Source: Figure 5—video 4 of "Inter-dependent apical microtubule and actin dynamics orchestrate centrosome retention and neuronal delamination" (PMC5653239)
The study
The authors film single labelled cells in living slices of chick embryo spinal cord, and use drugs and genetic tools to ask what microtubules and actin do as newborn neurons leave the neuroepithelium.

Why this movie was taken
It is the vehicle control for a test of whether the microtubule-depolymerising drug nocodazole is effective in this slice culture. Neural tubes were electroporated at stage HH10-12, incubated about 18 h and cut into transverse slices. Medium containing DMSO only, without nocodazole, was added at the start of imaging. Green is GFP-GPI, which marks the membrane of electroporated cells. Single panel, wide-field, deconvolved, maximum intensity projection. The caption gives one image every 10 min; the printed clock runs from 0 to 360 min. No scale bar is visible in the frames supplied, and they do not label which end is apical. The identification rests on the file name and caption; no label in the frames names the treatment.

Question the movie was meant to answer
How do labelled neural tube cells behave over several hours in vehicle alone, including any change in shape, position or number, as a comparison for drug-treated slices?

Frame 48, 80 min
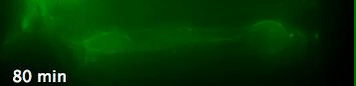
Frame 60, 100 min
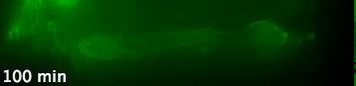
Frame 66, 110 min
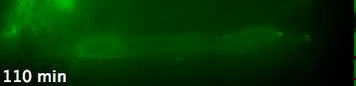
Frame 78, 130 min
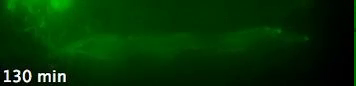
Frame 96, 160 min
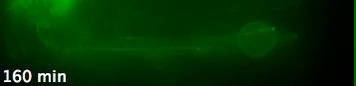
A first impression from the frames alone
Possible non-mitotic apical visit, followed by a second trip that ends in mitosis in the same cell. Seen: at 70-110 min a cell body runs to the apical side, becomes compact and re-elongates into a spindle ending exactly at the inner bright spot, with no furrow or countable daughters. At 120-170 min a strand still runs from mid-wall to that spot. At 210 min a bulge appears that ends close to the same spot, becomes a sphere at 220-250 min and is crossed by a membrane line at 260 min. Inference: if the shared ending identifies one cell, it came apically, went back without dividing, and returned about two hours later to divide. Knowledge: a daughter born near 100 min would not normally re-enter mitosis so soon, so shared identity would argue that the first visit was not a division. The notes treat the two visits separately. A nucleus going apically and returning without mitosis would depart from the standard link between G2 and apical movement; passive displacement by crowded neighbours is one possible cause. The main alternative is that two cells end at nearly the same place.

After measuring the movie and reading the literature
First apical visit was probably a cell division
A labelled chick spinal cord cell that seemed to visit the inner surface and leave without dividing had rounded up and probably divided, as the paper's own figure marks, so the division seen there two hours later probably belonged to another cell.

The proposal was that one neural progenitor came to the apical surface, left without dividing, and returned two hours later to divide. The deciding tests, a nuclear label or the original z-stack, are not available here, so what follows is one cluster, one first visit, in projection.

Both visits are real and end near the inner of two apical spots. The inner spot is unresolved at 180-200 min, so one cell is not shown.

The first visit does not look like a mere passage. At 80-90 min the body fits a circle of 19 px radius, as the second sphere does (18-19 px), with scores of 9.0-9.8 against 4.0-6.8 at 0-60 and 110-150 min and 8.2-9.6 for the third sphere. It is out of focus, with only its upper rim bright. The measurement has limits: the arriving body at 70 min and the bulge at 210 min score 8.1-8.3 without being spheres, and at 90-100 min the fit depends on the smallest radius allowed. An internal step of 0.19-0.23 at 90-100 min resembles the two recognised divisions (0.20, 0.29) and exceeds whole spheres (0.03-0.17), but narrowly, and it lies near a compression-block edge. A double ending after the visit did not hold up: 3 of 5 time points after, 2 of 12 at or before 110 min. The pixels therefore show rounding; they do not by themselves show division.

The source paper supplies the stronger evidence. Figure 5-figure supplement 1C is this movie, shows a round apical cell at 1 h 20 min, and outlines two daughters at 1 h 50 min under a legend describing mitotic progression. The yellow daughter is only partly outlined, so some doubt remains, but the authors had cleaner images.

If the first visit was a division, the sphere at 220-260 min is unlikely to be a daughter, since chick neural progenitors cycle in about 16 h on average. Two other labelled bodies were present while the first cell was apical. One likely gave the second division; that the mid-wall one gave the third is inference, as no nucleus could be followed through 140-210 min.

None of five other movies showed a non-mitotic visit in sampled frames, a weak negative. Back-and-forth interphase motion is in any case described in zebrafish retina.

Conclusion: probably three ordinary apical divisions in a small cluster. The third is unannotated but unremarkable. A break in the link between G2 and apical movement is not supported.

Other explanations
1) One cell visits without mitosis, returns and divides (first reader): about 5%. For: same projected ending; no clear furrow. Against: sphere-like size, authors' daughter outlines, other labelled bodies available.
2) A daughter of the first division divides two hours later: about 2%. For: same ending. Against: 16 h mean cycle.
3) First cell rounds, fails mitosis and re-enters: about 3%. For: rounding seen, furrow not. Against: authors outline two daughters; vehicle only.
4) First visit was an interphase shape made round by defocus or overlap, and the third sphere was another cell: about 5%. For: 70 and 210 min non-spheres score nearly as high; codec blocks visible. Against: round cell is clear in the paper's own panel at 1 h 20 min.

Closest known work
PMC5653239 (source, opened): nearest; same cell, first visit marked as mitosis. Left over: only the unannotated third division, which is ordinary. PMC2791877 (passages opened): zebrafish retina, nuclear motion stochastic except around mitosis; different tissue. PMC4309187 (review, passages opened): apical in G2, basal in G1, passive displacement. PMC3201213 (passages opened): chick neural tube slices, mean cycle about 16 h. PMC7538155 and PMC4752345 (found, not opened): crowding and back-and-forth nuclear motion.

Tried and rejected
Lower-quartile circle fit: failed its positive control (240 min sphere) and was dropped. Median-drop fit recovers 160-180 min spheres at every radius floor, but 90-100 min depends on the floor. Radius shrinkage at 100 min: withdrawn, it sat on the floor of 15 px. Double ending after the visit: withdrawn as evidence, 3 of 5 after against 2 of 12 at or before 110 min. Kymographs for nuclear identity at 140-210 min: could not separate overlapping bodies.

